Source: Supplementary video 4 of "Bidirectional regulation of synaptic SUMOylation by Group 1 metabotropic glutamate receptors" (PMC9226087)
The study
The authors use live imaging and biochemistry on cultured rat neurons to ask how the group 1 glutamate receptors mGlu1 and mGlu5 affect the deSUMOylation enzyme SENP1 at synapses, and which kinases are involved.

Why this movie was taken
It compares live hippocampal dendrites (18–21 days in vitro) expressing GFP-SENP1, shown in greyscale; brightness reports the tagged enzyme. Four panels, left to right: no kinase inhibitor, +H89 (PKA inhibitor), +Chelerythrine (PKC inhibitor), +KN93 (CaMKII inhibitor). All are in TTX with JNJ16259685 (JNJ, mGlu1 antagonist); the agonist DHPG is then added to activate mGlu5, at about 10 min according to the text. Spinning-disk microscope, 63x, single optical slice. The clock (min:s) runs from 00:00 to 35:00. The legend gives 0.033 Hz (about 30 s per frame), but the methods give 0.1 Hz and the file has 96 frames, so the exact interval is unsure. No scale bar is visible.

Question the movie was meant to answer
Does GFP-SENP1 fluorescence in dendritic spines and shafts change over time with DHPG, and does this depend on PKA, PKC or CaMKII activity?

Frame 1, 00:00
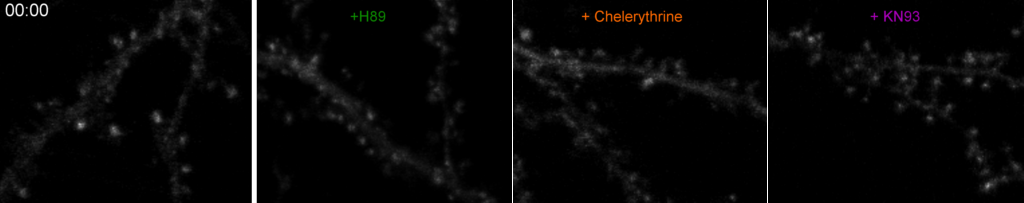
These rat hippocampal neurons are at rest before mGlu5 is activated, and GFP-SENP1 already occupies both dendritic shafts and spines, the small protrusions that receive most excitatory synapses. SENP1 cuts SUMO off target proteins, reversing the conjugation driven by Ubc9, so the amount of enzyme in a spine helps set how SUMOylated its synaptic proteins are. The tag reports where the enzyme is, not how active it is.

In neurons generally, mGlu5 couples through Gq to phospholipase C, producing IP3, which releases stored calcium, and diacylglycerol, which with calcium activates PKC. Calcium-calmodulin can also engage CaMKII, and PKA may be recruited indirectly. Here TTX silences action potentials and JNJ blocks mGlu1, so DHPG should act mainly through mGlu5; the inhibitors test which kinase links the receptor to SENP1.

At this baseline, many spine heads in all four dendrite samples carry more signal than the dim, grainy shaft, as in the untreated neuron, where a few heads stand out sharply. The enzyme is probably concentrated there by synaptic binding partners, although a single optical slice also favours spines in focus. Expression and focus differ between cells, so each dendrite must serve as its own reference.

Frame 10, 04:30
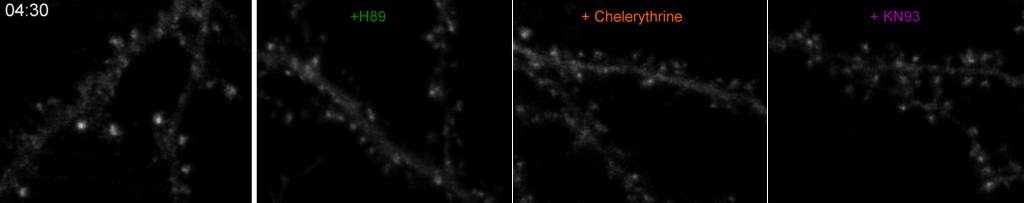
GFP-SENP1 is already shifting toward spines before DHPG is added. In the untreated neuron the bright heads strengthen steadily over these 4.5 minutes, by roughly a quarter to a half in the three strongest, and a spine on the thinner branch gains as much. The shaft rises only slightly after the first frames. The change is gradual and keeps its direction, so it is more than flicker.

SENP1 molecules probably keep exchanging through the spine necks, so a slow net gain would mean that entry briefly exceeds exit or that more binding sites become available. With TTX present and no agonist, that could be the dendrite settling after transfer to the microscope or responding to mGlu1 block. Heads settling into the optical slice would look similar.

Heads in H89 also brighten by about 15%, with a smaller shaft rise, and those in chelerythrine by a little under 10%. Those in KN93 stay level. Bleaching is not visible, because nothing fades. The baseline is therefore sloping rather than flat, and any mGlu5 response must be judged against that slope.

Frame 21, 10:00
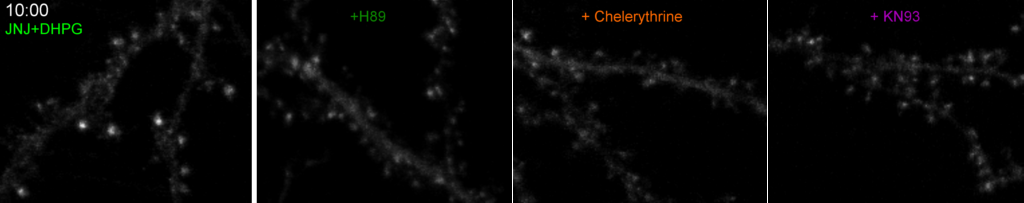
GFP-SENP1 keeps building up slowly in the untreated neuron's spines up to the moment the label announces DHPG. The strongest heads gain roughly another fifth, while the shaft holds level. By 10:00 the head-to-shaft contrast stands about a quarter above its 00:00 value. In H89, chelerythrine and KN93 the averages are now nearly flat. The untreated neuron thus enters the drug period with a trend already under way, and a later rise at the same pace would not by itself show an mGlu5 effect.

No response is expected yet. In neurons generally, mGlu5 drives calcium release and PKC activation within seconds to a minute, but changing a spine's SENP1 content also requires altered entry, exit or binding, which may take minutes. Earlier work showed that mGlu5 activation, through PKC, transiently traps the SUMO-conjugating enzyme Ubc9 in spines, and that it slows the exit of SENP1, which then accumulates over time (reviewed in PMC7693135). Which kinase links the receptor to SENP1 is the open question here. The informative sign would be heads pulling away from their own shafts faster than they do now.

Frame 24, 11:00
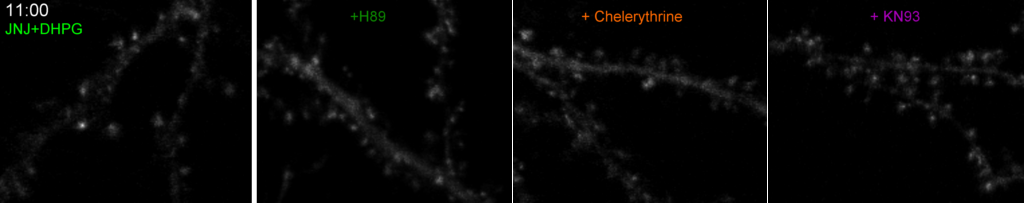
In the first minute after DHPG, the untreated neuron's GFP-SENP1 signal drops abruptly, but this is probably not the enzyme's answer to mGlu5. Heads and shaft each lose about 40% on average, most of it within 20 s. The contrast between them therefore hardly changes. Individual spines differ: two of the strongest heads lose more than half their peak and look softer, a third keeps a sharp core, and a head lying against the shaft grows brighter.

Soluble protein can cross a spine neck in seconds, so rapid escape is possible. However, enzyme leaving the heads should hold or raise the shaft signal, and the shaft dims in step. A small focus shift as the drug was added fits best, because it lowers some structures and brings another into the slice. A GFP-dimming acidification would not brighten one head.

The chelerythrine dendrite shows a weaker dip of about 10% in heads and shaft from 10:00, while H89 and KN93 hold their levels. So the disturbance is not confined to the untreated neuron and says little about the kinases. mGlu5 signalling has probably begun, unseen by this reporter. Later spine changes should be judged against the neighbouring shaft and against the sloping baseline.

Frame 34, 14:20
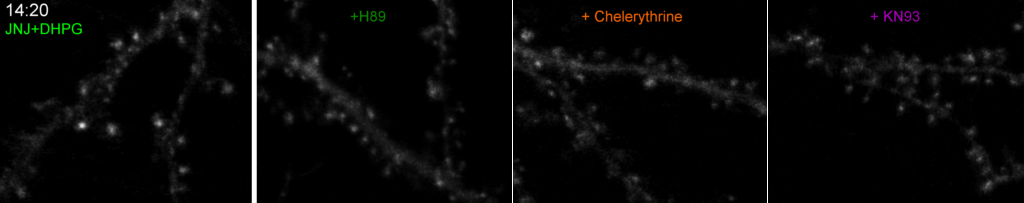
GFP-SENP1 signal returns to the untreated neuron's dendrite over these three minutes, so the fall after DHPG was not lasting loss or bleaching. The heads regain about 70% over their 11:00 low, partly within the first 40 s and then unevenly, and come close to their average level just before DHPG. The shaft recovers by about 40% and remains short of its earlier level. A shared recovery of this kind fits focus settling after the drug addition.

The heads nevertheless regain more than the neighbouring shaft, so spine-to-shaft contrast is now slightly above the pre-drug value. This could be an early sign of mGlu5 holding SENP1 in spines, through new binding sites or slower exit across the neck. It could equally be the baseline trend resuming, or compact heads gaining more than a broad shaft as focus improves. Only the average has recovered: two of the three strongest heads are still dimmer than at 10:00.

The chelerythrine dendrite recovers from its smaller dip in heads and shaft together, and H89 and KN93 heads stay near their pre-drug levels. None shows a separate gain in heads, but without a matching dip and recovery that difference cannot yet be assigned to any kinase.

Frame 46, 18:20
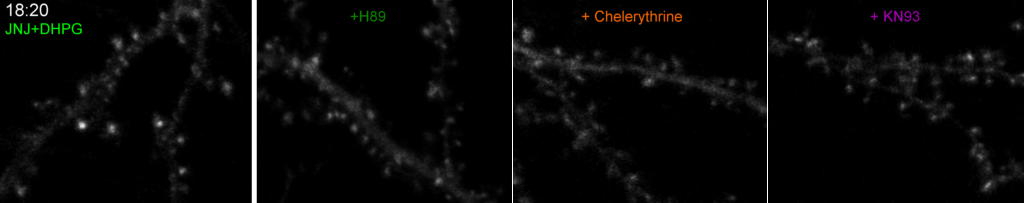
GFP-SENP1 climbs further in the untreated neuron's spines, relative to the shaft, by eight minutes into DHPG. Heads gain roughly another tenth on average while the shaft stays level, about a tenth below its pre-drug signal. Average head signal is now slightly above its pre-drug level. Yet two of the three strongest heads are still below what they showed at 10:00, so the contrast has risen partly because the shaft has not recovered. An isolated head between the other two has become more compact and somewhat brighter. If mGlu5 is acting, slower exit or new binding sites could hold enzyme that keeps entering from the shaft. Settling focus and the earlier upward trend remain alternatives.

In H89, heads and shaft rise together by only a few per cent. Beside the shaft, a cluster that looked like two heads shows three from about 15:40, at first partly merging again and clearly separate by 17:40, probably through actin-driven spine movement or a slight focus change. KN93 heads rise about a tenth by 16:20, little more than their shaft, and chelerythrine stays nearly level. By eye, no kinase can yet be singled out.

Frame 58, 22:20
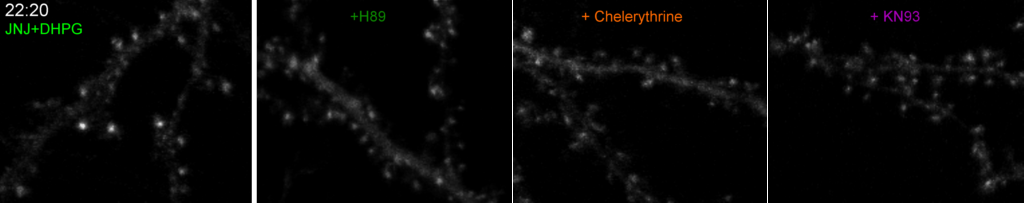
GFP-SENP1 stays enriched in the untreated neuron's spines twelve minutes into DHPG, with heads gaining unevenly above a dim, level shaft. The isolated head between the two strongest brightens by about 30%, mainly around 20:20, and tightens into a compact spot, passing its level at 10:00. The other heads peak near 20:20 and fall back, so their average gains little overall. The brightest head can no longer report much, because its centre now reaches the top of the displayed range. Uneven gains beside a weak shaft would fit slower exit or added binding sites in some spines, offsetting continued exchange through the neck. A head tightening as it moves into the optical slice would look much the same.

In H89 the whole dendrite brightens by close to a tenth, heads and shaft together. That points to more tagged enzyme, or more dendrite, in the slice rather than transfer into spines.

In KN93, the spine heads change outline and brightness from one moment to the next, and the strongest one drops after 18:20 and then fluctuates without a lasting gain. Chelerythrine heads gain a few per cent with a level shaft. No inhibitor-treated dendrite shows a rise in contrast like that of the untreated neuron.

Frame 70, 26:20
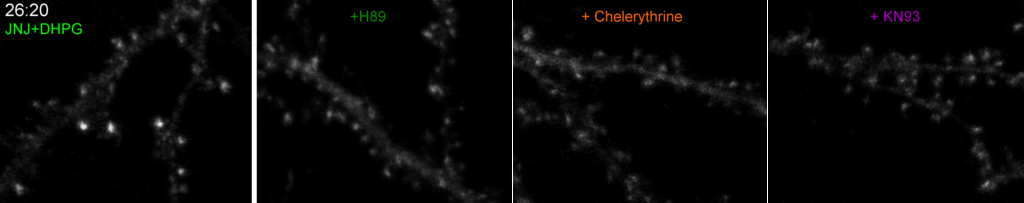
GFP-SENP1 rises again in the untreated neuron's spines sixteen minutes into DHPG, so the apparent pause at 22:20 was not a final plateau. Most heads strengthen from about 24:20. The isolated head between the two strongest and its neighbour each gain about a fifth, and several spines on the thinner branch and at the dendrite's edge gain 40% or more. The brightest head changes little, but it is already near the top of the displayed range. The shaft gains less than a tenth, so a general brightening does not explain the heads.

The spread of gains would fit mGlu5 slowing SENP1 exit to different extents, since each spine has its own neck and set of binding partners. The isolated head briefly looks split near 25:40 and ends elongated, probably through actin-driven reshaping. On the thinner branch, the brightening spine head has also drawn closer to its dendrite since 00:00, so its gain may partly reflect spine movement through the slice.

The H89, chelerythrine and KN93 dendrites keep their average head-to-shaft balance during these four minutes. The contrast with the untreated neuron supports retention, though the untreated heads were also the ones rising fastest before DHPG.

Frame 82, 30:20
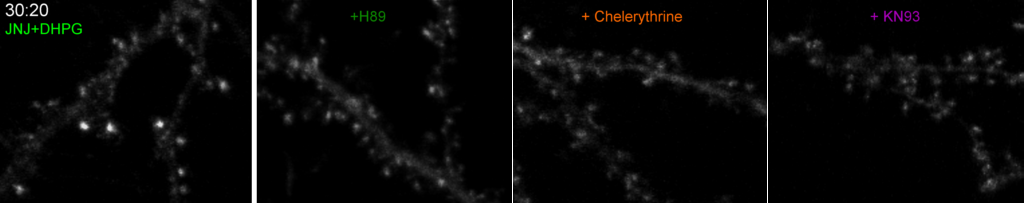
GFP-SENP1 stays enriched in the untreated neuron's spines twenty minutes into DHPG, and the average climb slows. The three strongest heads remain far brighter than the dim, grainy shaft. Their centres now reach the top of the displayed range, so any further gain in them would be partly hidden. The middle one, elongated at 26:20, passes through rounder and irregular outlines and is bright again at 30:20, which looks like actin-driven reshaping added to its earlier gain. Dimmer heads, which still have room to report, go on brightening unevenly: the spine on the thinner branch and one at the dendrite's edge both end above their 26:20 level. The maintained contrast fits entry balanced by slow exit or binding, and argues against a brief pulse of accumulation.

In chelerythrine, the heads near the far end of the main shaft brighten and soften from one frame to the next without a lasting gain. That suggests movement through the slice. The H89 dendrite keeps its slightly raised head and shaft signal. In KN93 the lower spine cluster softens slightly, probably through focus drift. Neither shows new enrichment of heads over the shaft.

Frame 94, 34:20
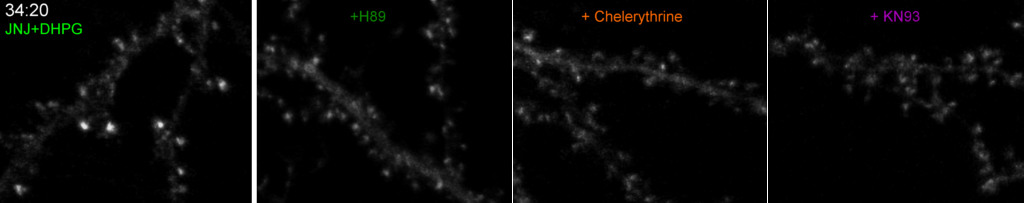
GFP-SENP1 holds its spine enrichment in the untreated neuron twenty-four minutes into DHPG. The same three heads stay bright at the display limit, and the spine on the thinner branch gains nearly a fifth more, while the shaft shows no matching trend. Retention over many minutes would not require immobile enzyme, since slow exit or rebinding could balance continued entry, as earlier work reported for SENP1 after mGlu5 stimulation (PMC7693135). If mGlu5 causes it, the added SENP1 could counter the earlier-described trapping of Ubc9 and limit how long synaptic proteins stay SUMOylated, though the tag shows location, not activity.

In chelerythrine, a small head midway along the main shaft brightens by about 45% and keeps the gain from about 32:40, and an isolated head at the edge gains a little too. Most neighbours do not, so this is a response of single spines, or their movement into focus, rather than of the whole dendrite. H89 and KN93 averages stay level.

The untreated neuron's head-to-shaft contrast is now nearly half above its level just before DHPG, but it had already risen by about a quarter during the ten minutes without agonist. Extending that earlier slope would reach a similar value. The movie is therefore consistent with mGlu5-dependent retention without isolating it, and one field per condition leaves the kinase unresolved.

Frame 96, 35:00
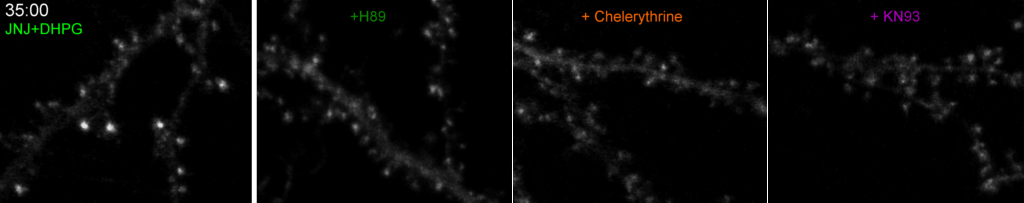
GFP-SENP1 shows no new redistribution in these last 40 seconds: in the untreated neuron the same three heads stay far brighter than the grainy shaft, twenty-five minutes into DHPG. The enzyme's spine pool shows no sign of draining while agonist is presumably still present. Without a washout, the movie cannot tell whether that pool depends on continuing mGlu5 signalling or on binding that outlasts it.

In chelerythrine, small heads along the shaft change outline and trade brightness from frame to frame, while the mid-shaft head that strengthened earlier stays bright. This fits actin-driven reshaping and focus flicker around a few lasting single-spine gains, and it suggests that the spines remain motile with PKC inhibited. H89 and KN93 dendrites keep their patterns.

Persistence alone cannot show an mGlu5 effect here, because the strongest heads were already bright, and still brightening, before DHPG. Only a gain beyond that earlier trend, measured as head-to-shaft ratio in many spines, would show mGlu5-driven retention.

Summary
SENP1 removes SUMO from synaptic proteins, so its amount in a spine helps set how long they stay SUMOylated. In all four dendrite samples GFP-SENP1 occupied shaft and spines, with many heads brighter than the shaft. The baseline was not flat: from 00:00 to 10:00 the untreated neuron's head-to-shaft contrast rose by about a quarter, and heads in H89 brightened too. In neurons generally, mGlu5 raises calcium and activates PKC; earlier work reported that it slows SENP1 exit from spines, so the enzyme accumulates (PMC7693135). In the untreated neuron, heads and shaft both lost about 40% within a minute of DHPG (11:00) while one head brightened, probably a focus shift, then recovered by about 14:20. Contrast rose until about 26:20–30:20 and then held, with heads ending nearly half above their pre-drug level and the shaft close to its own. In H89, heads rose by about a quarter and the shaft by nearly a fifth, so contrast barely changed. Chelerythrine heads rose by about 15%, with a contrast gain under a tenth. KN93 rose by about a tenth in both, with no change in contrast. This fits slower exit or added binding in the untreated neuron's spines, although the movie shows neither exchange nor enzyme activity.

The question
The movie answers partly. Without inhibitor, spine GFP-SENP1 rises over minutes after DHPG while the shaft does not; compare 10:00 with 18:20, 26:20 and 35:00. No inhibitor-treated dendrite shows a comparable rise in contrast, which would agree with PKA, PKC and CaMKII all contributing. Two things limit this. The untreated heads were already climbing before DHPG, at a pace that would reach a similar final contrast, and the 11:00 dip shows that focus can shift. The untreated dendrite also started with sharper heads, and its three strongest heads end at the display limit, which hides part of their gain. In the study's companion movies, a dendrite given JNJ alone gained only about 10% in contrast over a similar time. Another given JNJ with DHPG gained about 40%, but its rise too began before the agonist. That supports an mGlu5 effect, yet one field per condition and inhibitors with off-target effects leave the kinase question open by eye.

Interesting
First, spines on the same untreated dendrite differ: a few heads gain strongly and others barely change. Spines may differ in mGlu5 content, neck resistance or SENP1 binding sites. I am moderately confident of the difference, less of its cause. Co-image a red volume marker and a postsynaptic scaffold marker, and photobleach single heads to measure exchange.

Second, a spine on the thinner branch draws closer to its dendrite between 00:00 and 35:00 while its head becomes about twice as bright. Shortening of the spine, a changing neck or tilting into focus could each link movement to signal. I am confident of both changes, not of the link. Image the membrane in volume with SENP1 to separate spine shortening from tilt.

Third, the H89 dendrite brightens in heads and shaft together, before and after DHPG. More SENP1 may be arriving from the cell body, or the dendrite may be drifting into focus, so PKA inhibition could leave supply intact yet block selective retention. Confidence is low. Record H89 without DHPG, with a volume marker and z-stacks.

